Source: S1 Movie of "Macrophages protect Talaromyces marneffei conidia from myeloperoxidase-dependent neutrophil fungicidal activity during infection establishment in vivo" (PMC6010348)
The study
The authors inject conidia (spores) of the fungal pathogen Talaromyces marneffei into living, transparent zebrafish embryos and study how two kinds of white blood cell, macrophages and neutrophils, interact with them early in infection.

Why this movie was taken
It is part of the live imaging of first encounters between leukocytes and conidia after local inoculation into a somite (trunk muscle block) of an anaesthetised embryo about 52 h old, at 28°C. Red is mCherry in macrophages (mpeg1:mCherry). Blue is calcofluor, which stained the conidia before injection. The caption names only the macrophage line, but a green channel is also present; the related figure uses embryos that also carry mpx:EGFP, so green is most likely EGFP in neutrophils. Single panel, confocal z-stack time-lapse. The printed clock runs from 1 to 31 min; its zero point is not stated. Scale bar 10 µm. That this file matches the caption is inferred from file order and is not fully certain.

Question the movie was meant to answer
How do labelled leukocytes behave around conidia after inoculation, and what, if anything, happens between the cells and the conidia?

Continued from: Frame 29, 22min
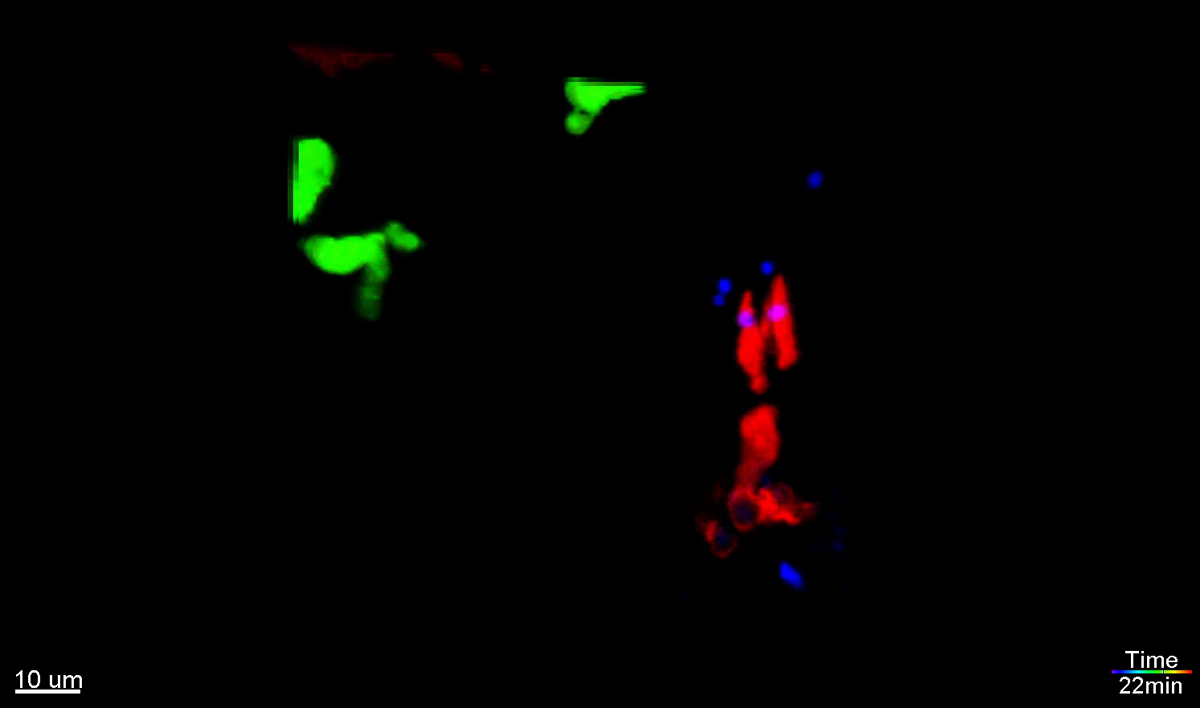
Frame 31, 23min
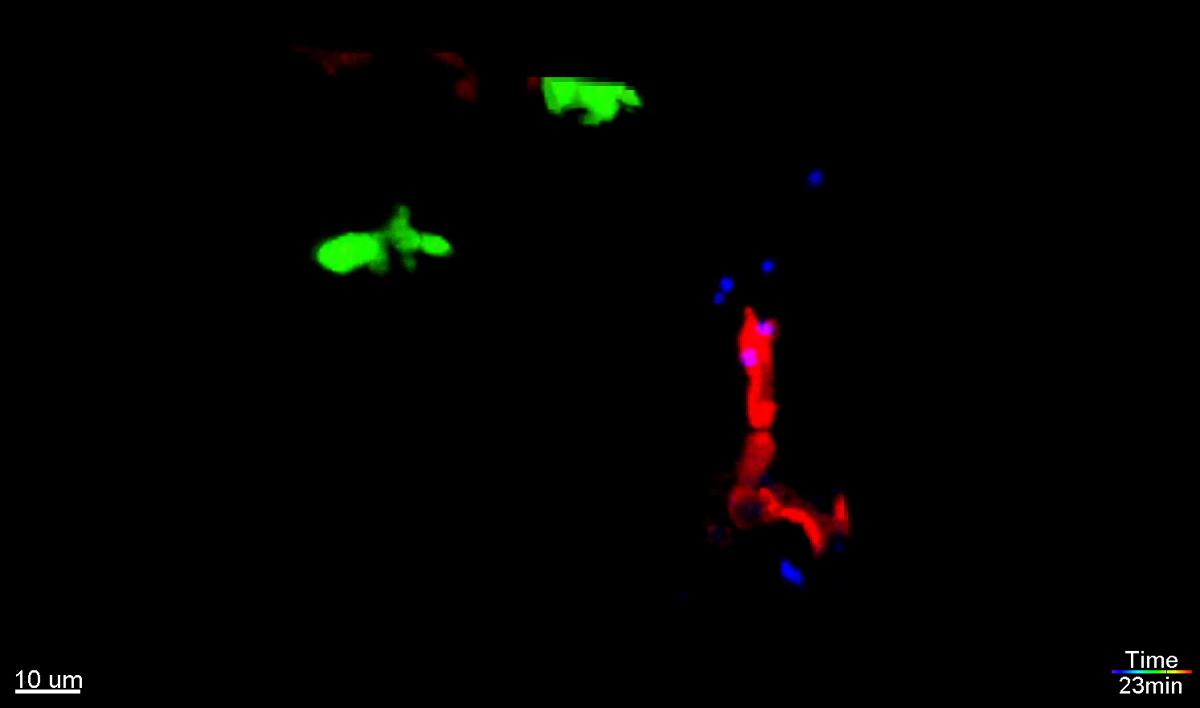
The spore-bearing macrophage gathers itself into one body and carries both conidia away from the free spores. Its two lobes merge into a column about 18 µm long; the front pulls back about 5 µm while the rear extends about 6 µm. Its conidia travel about 6 and 3 µm the same way as free ones barely move. That favours one cell with two internalised spores, probably in phagosomes moving with its cytoplasm, over two separate cells.

The rear macrophage draws back, widening the gap to about 4 µm, until the front cell's new rear closes it, at least in projection. The outlying ring breaks up and dims at 22 min, but by 23 min a thin mCherry rim again surrounds its faint calcofluor spot, so that presumed cup is neither clearly closed nor clearly lost. The rear cell's own 5 µm ring persists, while a curved lobe extends about 6 µm to further faint calcofluor, perhaps probing deeper spores.

One neutrophil retracts its side arm and thickens its forward one, which gains about 4–5 µm but remains about 40 µm from the main group. Its neighbour leaves the imaged area.

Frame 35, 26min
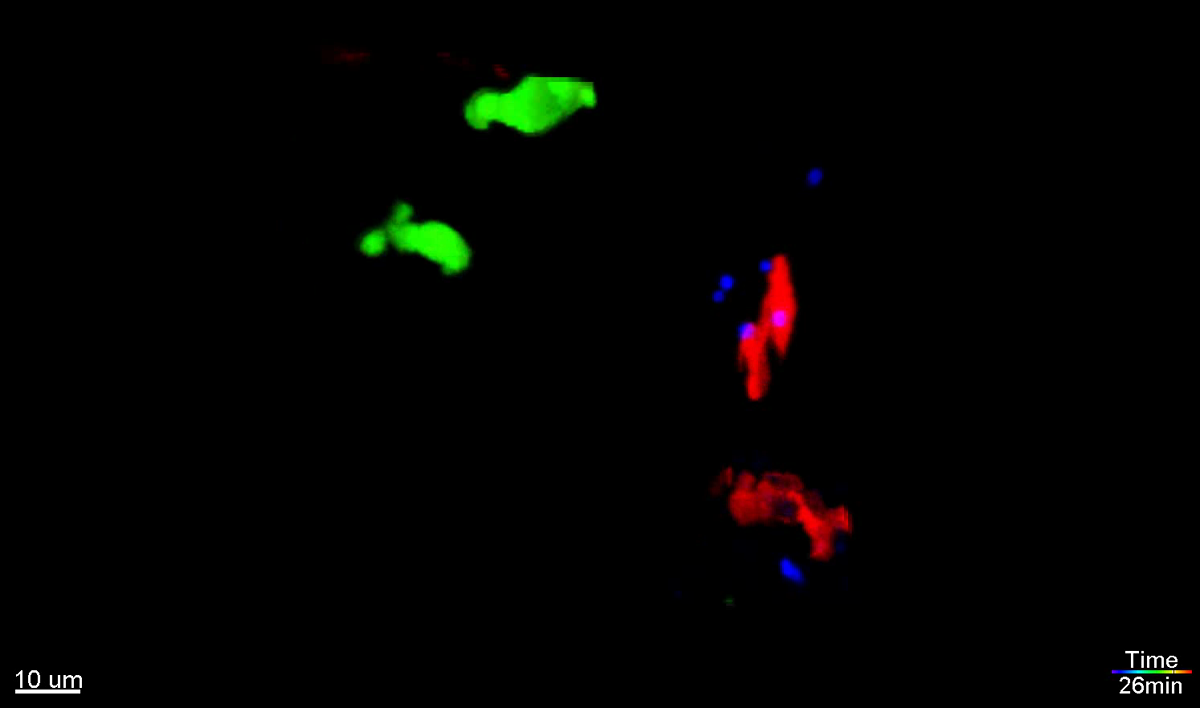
The spore-laden macrophage reverses course and divides its cytoplasm into two lobes again, so the carriage away from the free spores was temporary. Between 24 and 25 min its column splits into a spindle and a shorter lobe, still joined by a narrow bridge. Each lobe takes one conidium about 3 µm in that step, while free conidia stay put. Spores moving with the cell still favour uptake, although the shorter lobe's spore sits at its margin, incompletely covered by mCherry. The spindle then reaches beside a third, unmoved conidium, probably probing it.

The rear macrophage retracts its neck, opening a gap of about 11 µm, which supports two separate cells. Its mCherry-poor pocket of faint calcofluor, about 5 µm wide, shifts some 5 µm through the cell, as an internal vacuole would. The outlying ring re-forms clearly at 24 min, then ring and spot disappear together by 26 min: internalised, or simply out of depth.

The nearer of the neutrophils seen here shifts its bulk from rear to front past its side arm: its rear comes up about 7 µm and its front gains about 3 µm, consistent with actomyosin squeezing. It remains nearly 40 µm from the main group. EGFP along the imaged edge, present throughout, thickens and moves 20 µm or so sideways away from the spores.

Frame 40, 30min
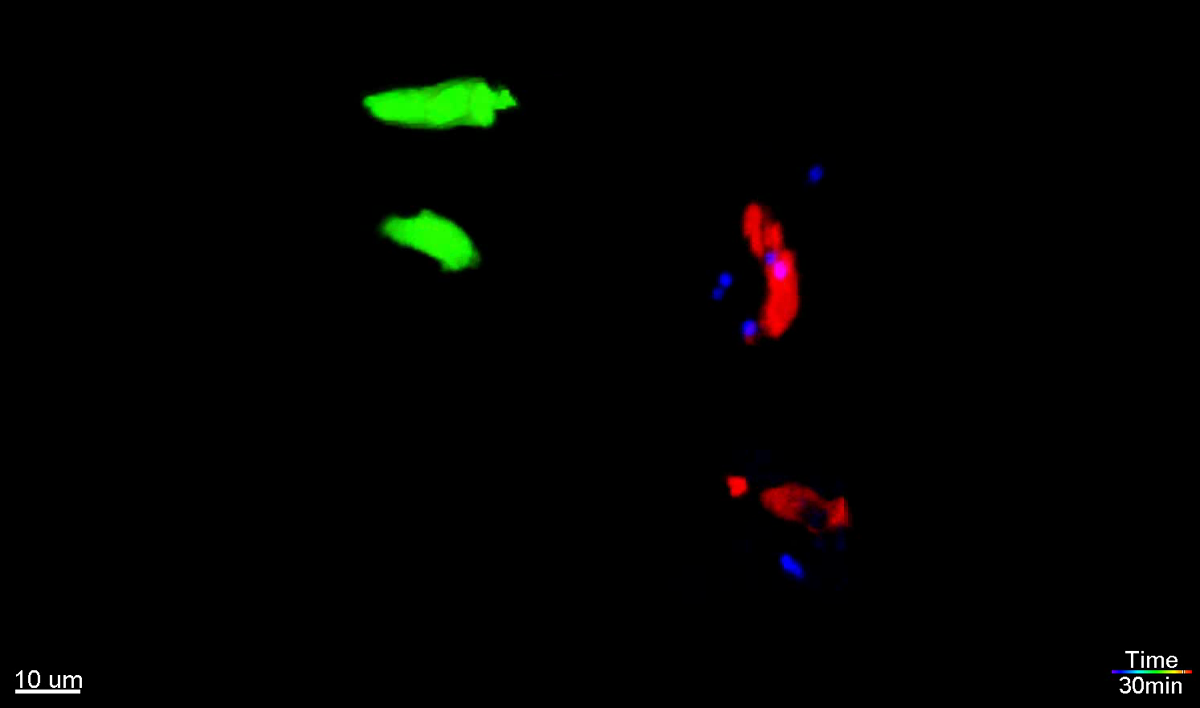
The leading macrophage commits to one end: it carries its first conidium about 7 µm, mostly between 26 and 28 min, and extends a forked front about 8 µm toward the upper outlier. Free spores barely move, so the first conidium is most likely inside a phagosome. The second lobe shrinks from about 11 to 2 µm while its conidium stays put, still capped by mCherry. A dim mCherry link to the main body remains until about 29 min and is barely resolved at 30 min, so the spore may be on a trailing strand, held in an incomplete cup, or being let go. The third conidium becomes overlapped by mCherry at 28 min, then shifts 1–2 µm with the cell, suggesting early capture.

The rear macrophage compacts, withdrawing its arm beside the lower outlier, and its calcofluor pocket moves about 5 µm further with it. The 3 µm mCherry piece beside it is probably the tip of the third macrophage, which the wider S3 movie shows standing there.

The nearer neutrophil visible here absorbs its rear lobe and side arm but stays about 36 µm from the nearest conidia. EGFP at the imaged edge shuttles along one axis, probably a neutrophil patrolling a tissue track, and ends farther from the spores. S3 shows the hidden neutrophil rounding up against the leading macrophage's rear.

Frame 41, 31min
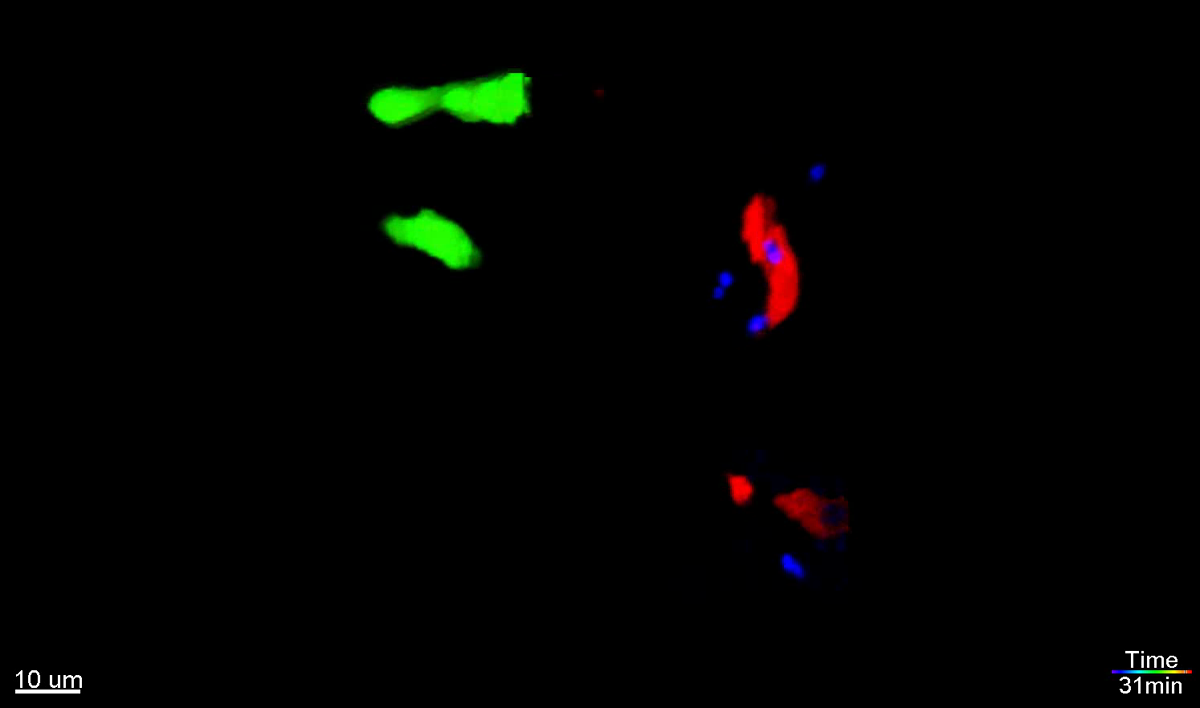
The leading macrophage keeps moving toward the upper outlier with two spores aboard, most likely in phagosomes. Its rear pulls in about 2 µm and its front gains about 1 µm, while both conidia travel about 2 µm the same way and close together. The two free spores beside them hold still, which strengthens the case that the third conidium, like the first, is internalised.

The second conidium, left behind while the cell moved on, now shifts about 1.5 µm toward the cell's rear and touches it. Free spores do not move with it, so the cell is probably pulling it in by the thin strand that linked them.

The rear macrophage draws in about 2 µm further and dims, and its calcofluor-holding pocket moves about 2 µm the same way. A pocket that travels with the cell fits a vacuole with faint spore material, though the source of that signal is unclear. The EGFP at the imaged edge pinches into two lobes, either one neutrophil squeezing forward or two overlapping, and the nearer visible neutrophil stays put. These cells remain distant, but the wider S3 movie shows another neutrophil within about 2 µm of the leading macrophage, just outside the depth imaged here.

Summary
*T. marneffei* conidia lie passively in muscle while macrophages find and handle them by reshaping their cytoplasm. At 1 min, two mCherry-positive macrophages are 35–40 µm away. One sends out a long, forking arm, probably actin-driven, which reaches the main group at 7–8 min. Its rear then follows as the second macrophage approaches. The first contact fails, and the arm withdraws by 10 min. From 13 to 15 min a macrophage surrounds one conidium and moves it. By 23 min two conidia travel with one body. By 30 min one has moved toward the upper outlier, while the second trails behind the cell on a thinning mCherry strand. From 31 to 34 min the cell draws that second conidium in, about 10 µm in all, and carries a third, overlapped since 28 min, at least 5 µm. Other macrophages form mCherry rings around fainter calcofluor. The small EGFP patches at 8–21 min belong to a neutrophil mostly outside the imaged depth. In the paper's wider movie of the same cells (S3) it lies over a conidium at 8–13 min, then stays against or within about 2 µm of the spore-laden macrophage to 34 min. No conidium visibly germinates.

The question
The movie answers this partly. Macrophages migrate to the conidia (1–8 min), probe them, withdraw, and then very likely phagocytose at least one and probably three (13–34 min). The best evidence is that conidia move with the mCherry-positive body while free neighbours share only a slow field drift of about 5 µm. A neutrophil contacts one conidium early without moving it, then accompanies the macrophage. Of the neutrophils seen whole in this movie, some stay over 35 µm away and others come within about 10 µm of the upper outlier (14 and 17 min) and leave. Projected depth, the cropped volume and no reporter of phagosome closure leave internalisation, chemotaxis and conidial fate unproven.

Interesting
First, a macrophage apparently touches conidia, leaves, and uptake follows minutes later, including the conidium its tip met at 7 min. Recognition may need a threshold of receptor engagement. I am moderately sure of the sequence, less of the touch. Depth-resolved imaging with an actin reporter, and conidia with masked or exposed β-glucan, would test this.

Second, one conidium is carried, left outside the main body from 28 to 30 min, then retrieved within about 1.5 min. The macrophage probably never let go: it may have kept a strand or cup around the spore while its bulk moved on. I am sure of the movement, less of the mechanism. A membrane or PI3P phagosome reporter, plus a dye that reaches only external spores, would tell trailing phagosome from recapture.

Third, a neutrophil stays pressed to the spore-laden macrophage for about 20 min, and in S3 overlaps the second conidium again at 33–34 min. In related work, neutrophils hand conidia to macrophages through focal contacts, *T. marneffei* typically within the first 2 h (PMC6746390). No handover is visible here, since no conidium clearly moves with the neutrophil, so the contact could be cooperation, competition or shared attraction. Whole-depth tracking and neutrophil depletion would test it.

